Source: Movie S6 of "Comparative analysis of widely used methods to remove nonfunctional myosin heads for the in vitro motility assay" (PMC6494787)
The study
The authors use in vitro motility assays with purified rabbit skeletal muscle proteins, not cells, to test how two treatments for nonfunctional motors, affinity purification and blocking actin, affect filament movement.

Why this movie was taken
It tests one ingredient of affinity purification alone. Heavy meromyosin (HMM, a myosin fragment) was mixed with 1 mM MgATP, stored 40 min at 4 °C, then adsorbed to a trimethylchlorosilane-coated glass surface, without affinity purification or blocking actin. Bright objects are actin filaments labelled with rhodamine-phalloidin; HMM is unlabelled. The assay solution contains 1 mM MgATP. Single panel, fluorescence, 28.0 °C, 4.98 frames per second (100 frames, about 20 s), field 133.3 x 133.3 µm. The Movie S5 caption also says MgATP was present, so the intended control is unclear.

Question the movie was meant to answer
How do actin filaments behave, in fraction moving and in speed, when HMM was adsorbed with MgATP present?

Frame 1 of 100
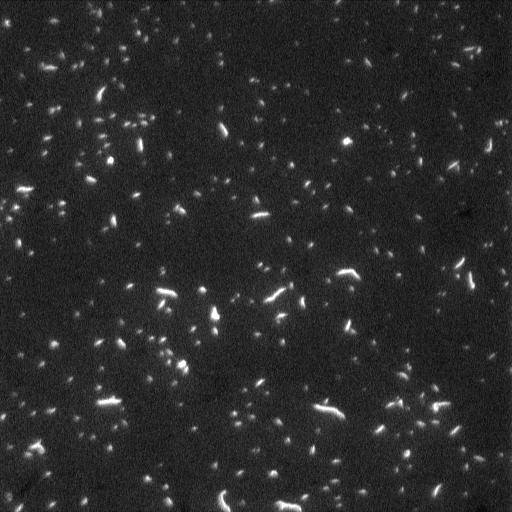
Actin filaments, made visible by rhodamine-phalloidin, lie on a silanized glass surface coated with unlabelled heavy meromyosin, the two-headed, motor-bearing part of muscle myosin. In this assay a head binds actin, releases phosphate and then ADP as it strokes, and lets go when a new ATP binds; many anchored heads cycling out of step slide a filament along its length. At 1 mM MgATP, active heads should detach quickly. A damaged head that ATP cannot release instead acts as a tether, slowing or stalling the filament. Here the HMM met MgATP before adsorption but was never cleared of such heads by pelleting with actin, so the movie probes whether ATP exposure alone changes the fraction moving or the speed.

At the start, the surface holds many filaments in sharp focus, which implies that heads are keeping them close to the glass despite ATP. Most are short, near the size of a resolution-limited spot, and only a few reach about 5–9 µm. This probably reflects shearing during handling, or severing where active heads pull against stuck ones. Several longer filaments are bent, which fits either a curved sliding path or local pinning. The brightest compact spots are probably clumped or overlapping filaments. A single frame cannot tell sliding filaments from tethered ones.

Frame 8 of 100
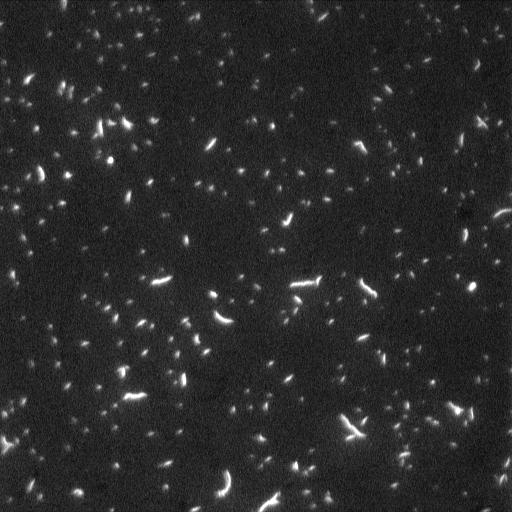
Most filaments are being propelled by the HMM bed, so many heads are cycling through binding, stroke and ATP-driven release. Over the 1.4 s, several long filaments advanced roughly 7 µm along their own length, about 5 µm/s, in different directions; flow or diffusion would not do this. One turned back on itself in a tight hook and left in nearly the opposite direction, probably because its leading tip swung freely until new heads caught it and the rest followed the same path.

A minority do not glide: one compact bright spot and several faint short filaments hold their places. Elsewhere, an elongated filament shortened into a compact spot and then stayed put, consistent with its front being pinned by an ATP-insensitive head while active heads pushed from behind. Conversely, two bright blobs opened into elongated, moving filaments, so some of the "clumps" I suggested earlier were probably folded or sharply turning filaments.

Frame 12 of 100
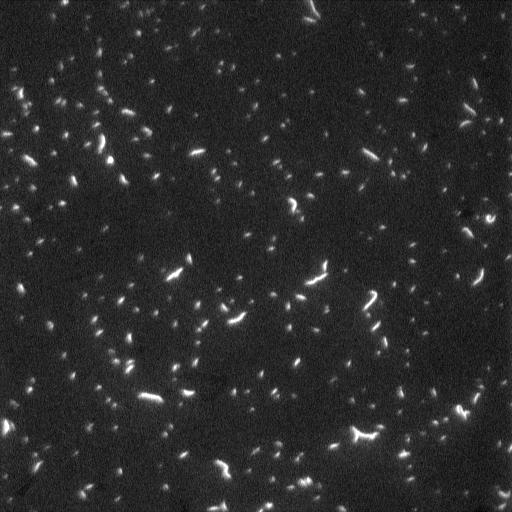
The HMM bed keeps driving most filaments at roughly 4.5–5 µm/s: over 0.8 s, several long ones advanced 3.5–4 µm along their own paths. This is no slower than before, so resistance is not building up. A steady speed cannot exclude a uniform drag from scattered ATP-insensitive heads, because modelling predicts that even a few per cent of inactive heads slow sliding [PMC11445438].

Filaments steer from the front. One bent its leading tip around and drew its body through the turn into a hook, supporting the free-tip explanation. Another, sliding in from the edge of the field, curled into a tight loop; its front may have been caught while its rear was still being pushed. A long filament ran its tip onto a short one just ahead of it, and the two briefly looked like one kinked filament. The gap now opening at the kink is these two parting, not a break.

The spot I read as pinned has let go. About 1 s after it rounded up, it opened and slid away as a 5–6 µm filament, roughly back toward the side it came from, so its hold was brief. A smaller bright spot and several faint short filaments still have not moved, consistent with tethering by ATP-insensitive heads.

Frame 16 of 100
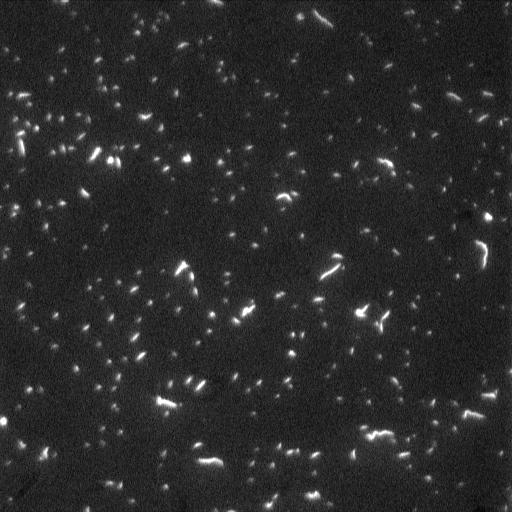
The HMM bed still drives most filaments at about 4–6 µm/s, so the heads that keep cycling show no sign of fatigue or added drag.

One filament gives the clearest picture yet of a local tether. Its leading tip stopped within the first 0.2–0.4 s, while its tail kept advancing several micrometres at roughly gliding speed, collapsing the body into a bright knot at the stopped tip. Probably an ATP-insensitive head held the tip while active heads pushed the rest; a tight hairpin turn is the alternative. Another elongated filament also shortened into a spot, and the looped one has compacted in place.

The brightest stationary spot remained fixed as a short filament slid up beside it, so the surrounding surface is motile and the obstruction is local. The short filament that had overlapped the long one's tip stays separate and advances at a similar speed, as two independent filaments should. Elsewhere, a "branch" left as a separate filament, and two filaments met and now resemble one.

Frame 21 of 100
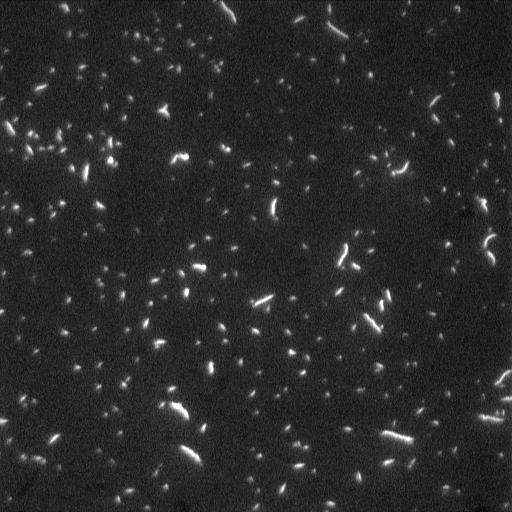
The HMM bed still propels most filaments at about 5 µm/s: over 1.0 s two long ones advanced roughly 5 µm along straight paths, so cycling heads carry them with no loss of speed.

The filament I read as a local tether has freed itself. Its knot opened within about 0.4 s, and its front ran out at a steep angle to its former path. The tip was turning through a hairpin or, equally plausibly, was held only briefly, until the heads pushing from behind pulled it off. A hold that never breaks is no longer a good explanation there. Another bright spot likewise unfolded into a gliding filament, while a curved filament compacted and then reopened into an arc with a gap, possibly a break or a second filament.

Two filaments that met in a hook separated again, so they crossed without lasting attachment. The brightest spot and a few other compact ones held position, leaving persistent tethering likely only for a minority.

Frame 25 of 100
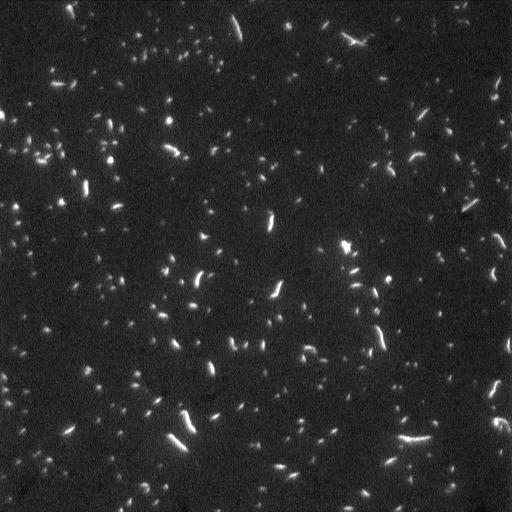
The HMM bed keeps gliding most filaments at roughly 4.5–6 µm/s. Two neighbouring filaments slide past each other in opposite directions, as expected if each is steered by its own actin polarity on randomly anchored heads, and not if flow carried them.

One medium-length filament shows a full fold and release. It shrank to a round spot within 0.4 s, then stretched out again from the same place over the next 0.4 s. Its tip probably swung back along the body and was recaptured by other heads, a hairpin turn that needs no stuck head, so the compaction I took for pinning in earlier notes is weak evidence on its own. A longer filament is now folding into a bright knot at its front while its tail runs in at gliding speed; whether its tip is held or turning is still open.

The brightest spot and several faint short filaments have not moved, so they remain the better candidates for tethering by ATP-insensitive heads.

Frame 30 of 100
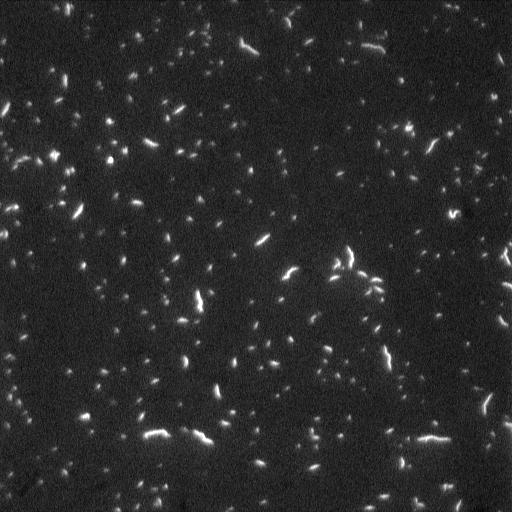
The HMM bed is still propelling most filaments at about 5 µm/s. A long one slid nearly 5 µm straight ahead in 1.0 s, and the two antiparallel neighbours have separated in opposite directions, so polarity still sets direction.

The question left open at the bright knot is answered: within about 0.4 s it opened into a curved filament that moved off at gliding speed, so its front was turning or only briefly held.

Another filament makes a stronger case for resistance at the tip. Its leading end nearly stopped over the last 0.4 s while its rear kept coming, and its body crumpled into a zigzag. Repeated bends suggest compression between a held front and active heads behind, though a tortuous turn is possible. A shorter filament shrank to a spot within 0.2 s and has stayed put for 0.8 s, longer than the 0.4 s fold-and-release seen earlier, so it joins the tethering candidates. The brightest spot and several faint ones remain fixed.

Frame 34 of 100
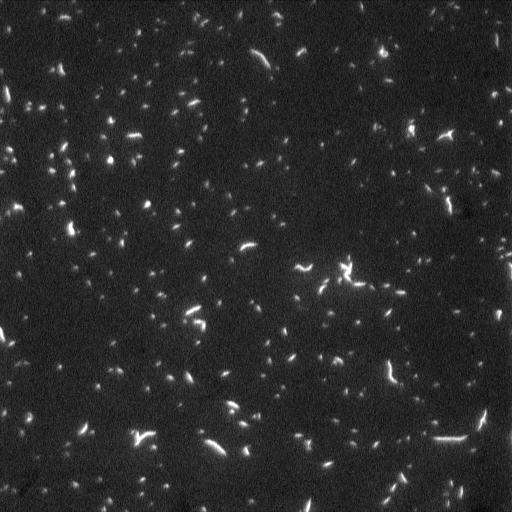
The HMM bed still drives most filaments at about 5 µm/s: a long filament near 9 µm slid roughly 4.4 µm straight ahead in 0.8 s without buckling, so nothing held its front.

The crumpled zigzag filament, my best case for resistance at the tip, has released. It opened into a hook and then an almost straight filament within 0.6 s, moving away from the knot on a new heading. Any tether there was brief; a winding turn fits equally well. Another filament, about 6 µm long, has done the reverse, its front nearly stopping while the rear ran in and packed into a knot. It may be held or turning, and only its later behaviour can distinguish these.

One thick body forked, then separated into two filaments that slid off on diverging headings. They had been separate until they ran together just before this interval, so this is an overlap parting, not a break. The short filament that rounded up earlier has now stayed compact for about 1.6 s and is the strongest recent tethering candidate. The brightest spot remains fixed, so lasting arrest still looks confined to a minority.

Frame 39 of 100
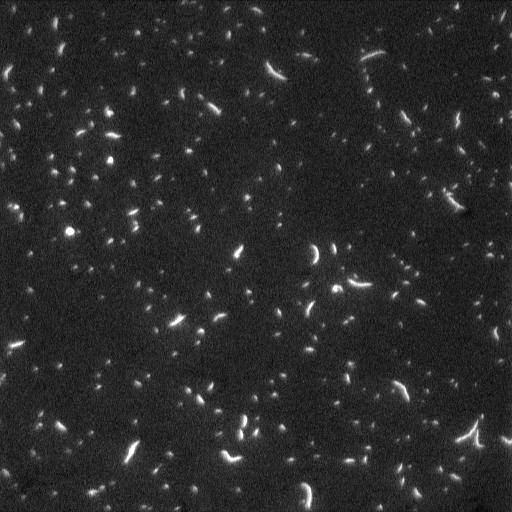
The HMM bed still moves most filaments at about 5–5.5 µm/s, and the filament packed into a knot has rejoined them. Within 0.4 s it opened, then slid away as a 6–7 µm gently curved filament, so its front was turning or only briefly held. The bright tangle of filaments also came apart: one slid off in one direction and a short one in another, leaving a compact spot. These filaments were mostly crossing on the surface rather than permanently crosslinked.

The 9 µm filament kept its rear advancing at about 5.5 µm/s while its front veered alongside another filament travelling roughly the opposite way. Contact may have deflected the free tip, but a chance capture by nearby heads could do the same.

Two filaments are better tethering candidates. One shrank to a round spot within about 0.2–0.4 s and has since stayed in place for at least 0.6 s. The short one that rounded up at about 5 s has stretched a little but crept only about 2 µm in 1 s, far below gliding speed. The brightest spot and several faint ones also remain fixed.

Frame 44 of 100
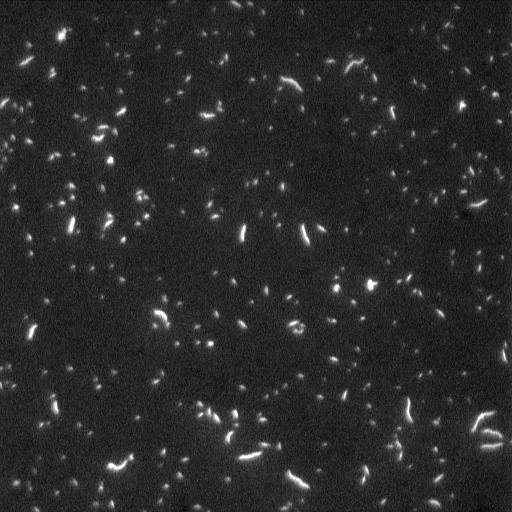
The HMM bed still propels most filaments at about 5 µm/s, and it has reclaimed both tethering candidates. The one that had shrunk to a round spot stayed compact for another 0.4–0.6 s, then opened and slid off as a straight filament of about 4–5 µm, back toward the side it came from; its arrest lasted more than 1 s. The short one, nearly still since about 5 s, slid off at gliding speed after about 3 s. Both arrests were reversible, so a hold that never breaks does not explain them. A slow turn, or a tether that the pushing heads eventually overcame, would.

A 6–7 µm filament is now packing into a bright knot: its front has barely advanced for nearly 1 s while its tail ran in about 4 µm, at near-gliding speed. That fits a held tip pushed from behind, or a slow turn.

A curved body of about 4 µm came apart and was joined by other short filaments in a small ring. The curve had itself formed when a short filament met the tip of a longer one, so this is a chance crossing rather than severing. The forked filament separated into gliding neighbours, so it too was a crossing. The brightest persistent spot remains fixed.

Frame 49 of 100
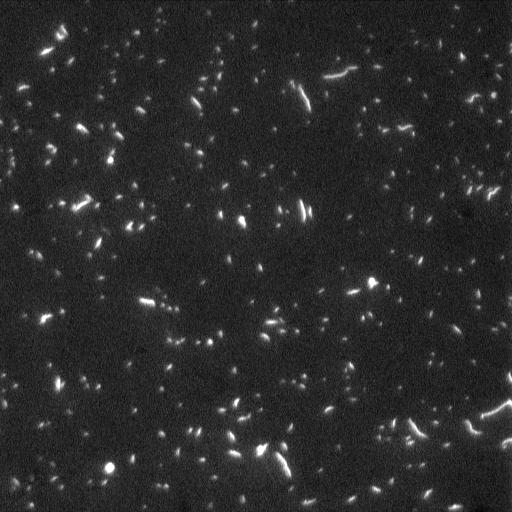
The HMM bed still glides most filaments at about 5–6 µm/s, but the filament that was packing into a knot remains gathered at its front, which has barely moved for almost 2 s. At gliding speed its 6–7 µm length would pass a free turn in about 1.3 s, so it is a good candidate for a held tip, though earlier knots eventually escaped. A second filament, S-shaped and about 7 µm long, has collapsed too: its front stopped and its tail ran in within about 0.6–0.8 s, leaving a round spot. A third, of about 6 µm, is folding the same way, its rear advancing much farther than its front.

A shorter filament kept moving at only 2.5–3.5 µm/s and shortened as its rear gained on its front, while a neighbour slid about 6 µm. This suggests local drag or a turning front, not a general slowing.

The ring of short pieces dispersed and its members moved apart, as expected of independent, motile filaments that met by chance. The persistent bright spots remain fixed.

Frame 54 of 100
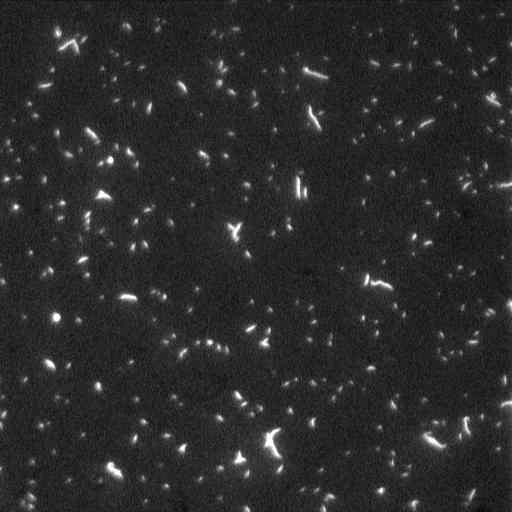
The HMM bed keeps most filaments gliding at about 5–6 µm/s, and it has now freed both candidate held tips. The longer-lasting knot, whose front had been nearly stationary for over 2 s, opened within about 0.4 s into a filament of about 6 µm. The round spot unfolded over roughly 0.4–0.8 s into a short, thick filament. Reversible folding, or a tether that breaks under the push of active heads, therefore explains these arrests better than a hold that never breaks. The reverse continues elsewhere: a filament of about 4 µm rounded up as its rear ran in, its front advancing only about 1 µm.

Three separate filaments converged into a Y, with one short member arriving at gliding speed, so this is a chance overlap rather than a branched filament. Two parallel filaments travelled side by side in the same direction, covering about 5–6 µm together; they probably share polarity.

The small, long-standing bright spot and several fainter ones are still fixed while short filaments glide around them, so they remain the only strong candidates for lasting tethering.

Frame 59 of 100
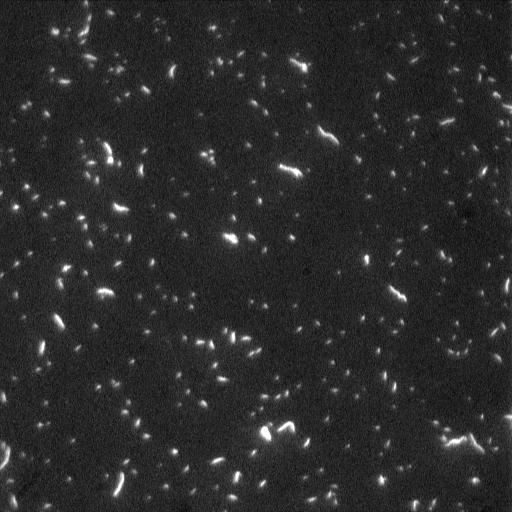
The HMM bed still drives most filaments at about 5–6 µm/s. One near 7 µm advanced both its front and rear by nearly 6 µm in 1.0 s, so neither end was held and its body was not compressed.

Folded filaments keep escaping. A round spot lengthened over about 0.6–0.8 s into a filament of about 4–5 µm, and a thick knot opened through a hook into a 6 µm filament. This again favours hairpin turns or brief tethering over holds that never break. Conversely, the Y-shaped group collapsed into a compact body; overlapping short filaments make it impossible to say whether a tip is held there.

The brightest tangle separated: one filament slid off and bent sharply, leaving another folded into a spot. The side-by-side pair veered the same way and now overlaps, which fits shared polarity, though why they turned together is unclear.

The long-standing spot stayed fixed while a filament glided up to it, so lasting arrest remains local and rare.

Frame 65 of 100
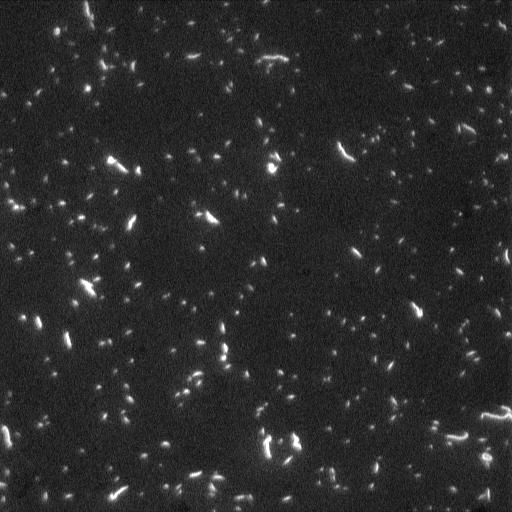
The HMM bed still propels most filaments at about 5 µm/s: a long filament slid about 6 µm in 1.2 s at nearly constant length, so nothing held its front.

A filament of about 4 µm shows a turn in full. Its leading tip curved away, its body followed through a C-shaped arc, and it left on a heading more than 90° from the original without stalling. A free tip recaptured by new heads explains this without a stuck head. Two compact filaments also stretched out and slid away; one had held its place for about 0.6 s.

Meanwhile, the overlapped side-by-side pair parted. The shorter member slid off by itself, while the longer one, about 5 µm, buckled into a zigzag and then a bright spot over about 0.6 s as its rear outran its front. It may be briefly held or turning, and its neighbour's free departure shows the obstruction is local. Two filaments met nearly head-on and now overlap, so that bright body is probably not a fold. One bright spot and several faint ones remain fixed, still the better candidates for tethering by ATP-insensitive heads.

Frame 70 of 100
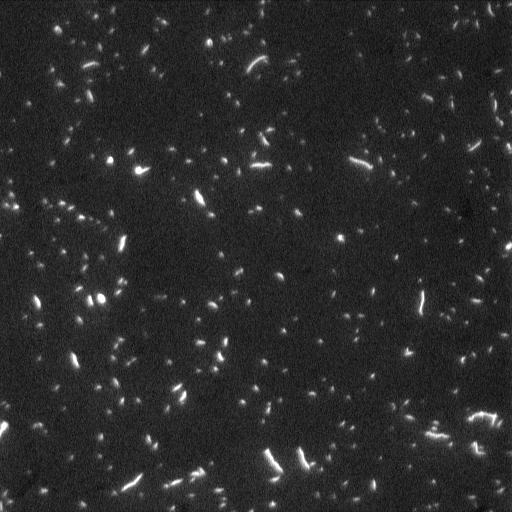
The HMM bed still drives most filaments at about 5 µm/s. A curved one advanced both front and rear by nearly 5 µm in 1.0 s, keeping its length and following its own bend, so neither end was held.

Arrest stays local. A filament whose rear overlapped a fixed bright spot slid clear within 0.2 s and left the spot in place, so whatever holds the spot did not hold the filament. That filament then curved into a short neighbour, and by 0.6–0.8 s the two had become a compact body. Overlap and folding cannot be separated there, so it is weak evidence for a tether.

Folded filaments again escaped: one bright knot opened through a hook into a straight filament of 5–6 µm over about 0.8 s. A thick body split into a short filament and a round spot, which fits overlapping filaments parting, though a break is possible. Several faint short filaments remain fixed, still a minority.

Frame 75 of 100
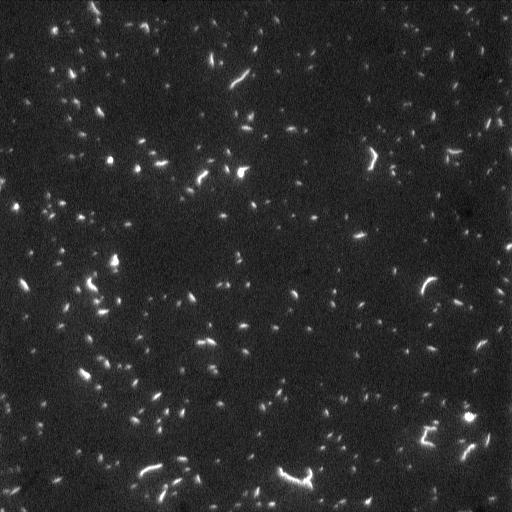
The HMM bed still drives most filaments at about 5–6 µm/s: a curved one advanced front and rear by nearly 6 µm in 1.0 s, straightening as it went.

The strongest new resistance is in an arched filament of about 8 µm. Its front barely moved while its rear ran in at near-gliding speed, gathering the whole body into a bright round spot within about 1 s. Active heads probably pushed against a held tip, but earlier knots mostly reopened, so only a longer arrest would implicate an ATP-insensitive head. Another filament bent into a V and left on a sharply different heading without stopping, a turn that needs no tether.

Two compact spots opened into gliding filaments, again showing that folding is reversible. A short filament slid off another round spot, which stayed in place, as did a bright neighbour; such persistent arrests remain a minority. Two long filaments also met and overlapped, so their hooked outline is probably not one folded filament.

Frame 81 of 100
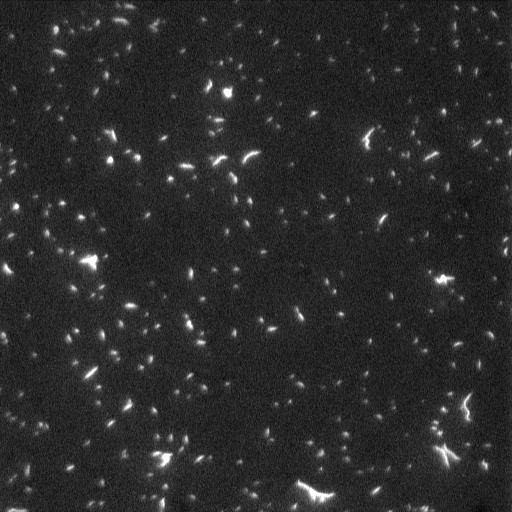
The HMM bed still moves most filaments at about 5 µm/s: a straight one slid 6–7 µm in 1.2 s without buckling. It has also freed the arched filament I called the strongest new resistance. Its round spot held for several tenths of a second, then unwound over about 0.6 s into a wavy filament of 7–8 µm, so whatever held it let go.

A 6–7 µm filament has now done the reverse. Its rear ran in while its front stopped, leaving a compact spot by the last 0.2–0.4 s. A curved filament similarly gathered into a knot; both may be turning or briefly held. A shorter filament rounded up for about 0.4 s, then left at a steep angle to its old path, as expected of a hairpin turn.

Two filaments converged into a T and then a bright triangular body, so that mass is overlap, not one fold. A few compact spots remain fixed, still the better tethering candidates.

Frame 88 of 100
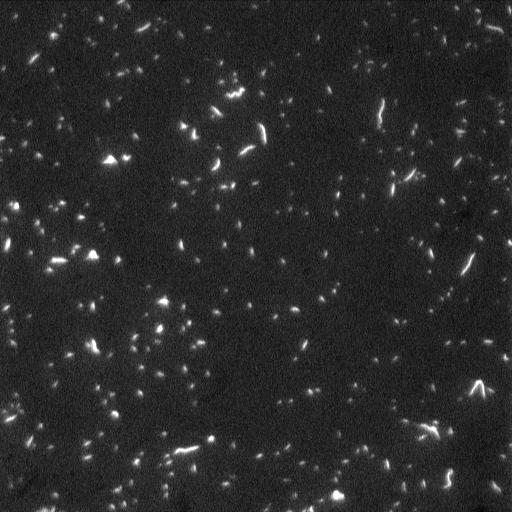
The HMM bed still drives most filaments at about 5 µm/s, and it has released the compact spot flagged last time. The spot held through the first 0.4 s, so its arrest lasted about 0.8 s in all, then opened into a wavy filament of 5–6 µm. The knotted curved filament likewise unfolded and left nearly straight. Brief tethering or turning again explains these better than a permanently stuck head.

An 8 µm filament now shows a hairpin: it advanced, then its front doubled back over about 0.4 s while its rear followed, forming an inverted V, as expected of a free tip caught by new heads.

The triangular mass parted, confirming overlap: one filament slid off while a round spot stayed for about 1 s. Two crossed filaments also separated in opposite directions, consistent with opposite polarity. Elsewhere, one of two overlapping filaments gathered into a spot that has held for 0.6 s, still too short to implicate ATP-insensitive heads. A few other spots have not moved.

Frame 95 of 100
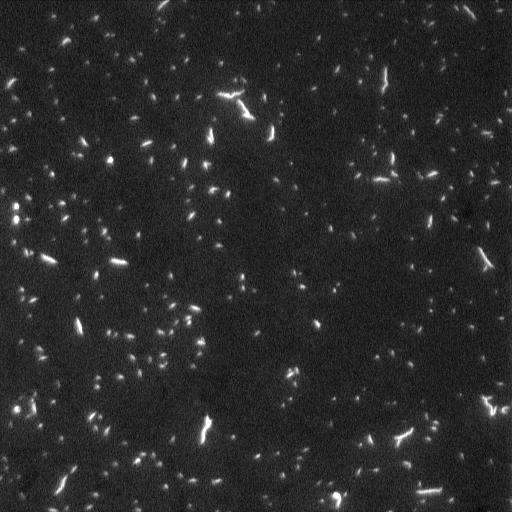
The HMM bed still propels most filaments at about 5–6 µm/s: a roughly 7 µm one slid about 8 µm in 1.4 s without marked buckling, so there is still no sign of motor fatigue or ATP depletion.

A filament of 6–7 µm completed a hairpin: it advanced, its front doubled back into an inverted V, and its body followed onto a sharply altered heading within about 0.4 s, as expected of a free tip caught by new heads. Another turned almost 90° without stalling. The earlier inverted V pulled through its bend, then its front stopped and its body crumpled, so it may now be turning again or briefly held; a short filament lying across its rear exaggerates the zigzag.

Arrests again reversed. One filament rounded up within 0.4 s and reopened, and a bright spot has just unfolded into a hook after about 1.8 s, which weakens its case as a permanent tether. A bright triangular body parted, leaving a stationary round spot. The few remaining fixed spots could still be held by ATP-insensitive heads.

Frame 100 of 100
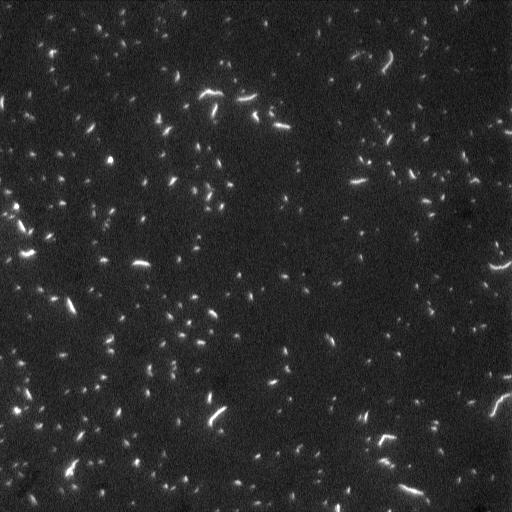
The HMM bed is still propelling most filaments at about 5–6 µm/s as the movie ends: two filaments of about 5 µm each advanced 5.5–6 µm in 1.0 s at steady length. The heads show no fatigue over 20 s.

The crumpled zigzag opened through a V into a smooth S-shaped filament of about 7 µm within 0.6 s, so its front was turning or only briefly held. One of two neighbouring bright spots also unfolded and slid away while the other stayed. A 4 µm filament swung its front through nearly 90° and its body followed, a turn that needs no tether. A thick bent body parted into two motile filaments, probably an overlap, though a break is possible.

About 25–35 spots, most of them faint, have held their places throughout, roughly one in ten of the labelled objects. They could be held by ATP-insensitive heads or stuck directly to the surface. Persistent arrest is therefore a minority here, but without an untreated comparison the movie cannot show that ATP exposure caused this.

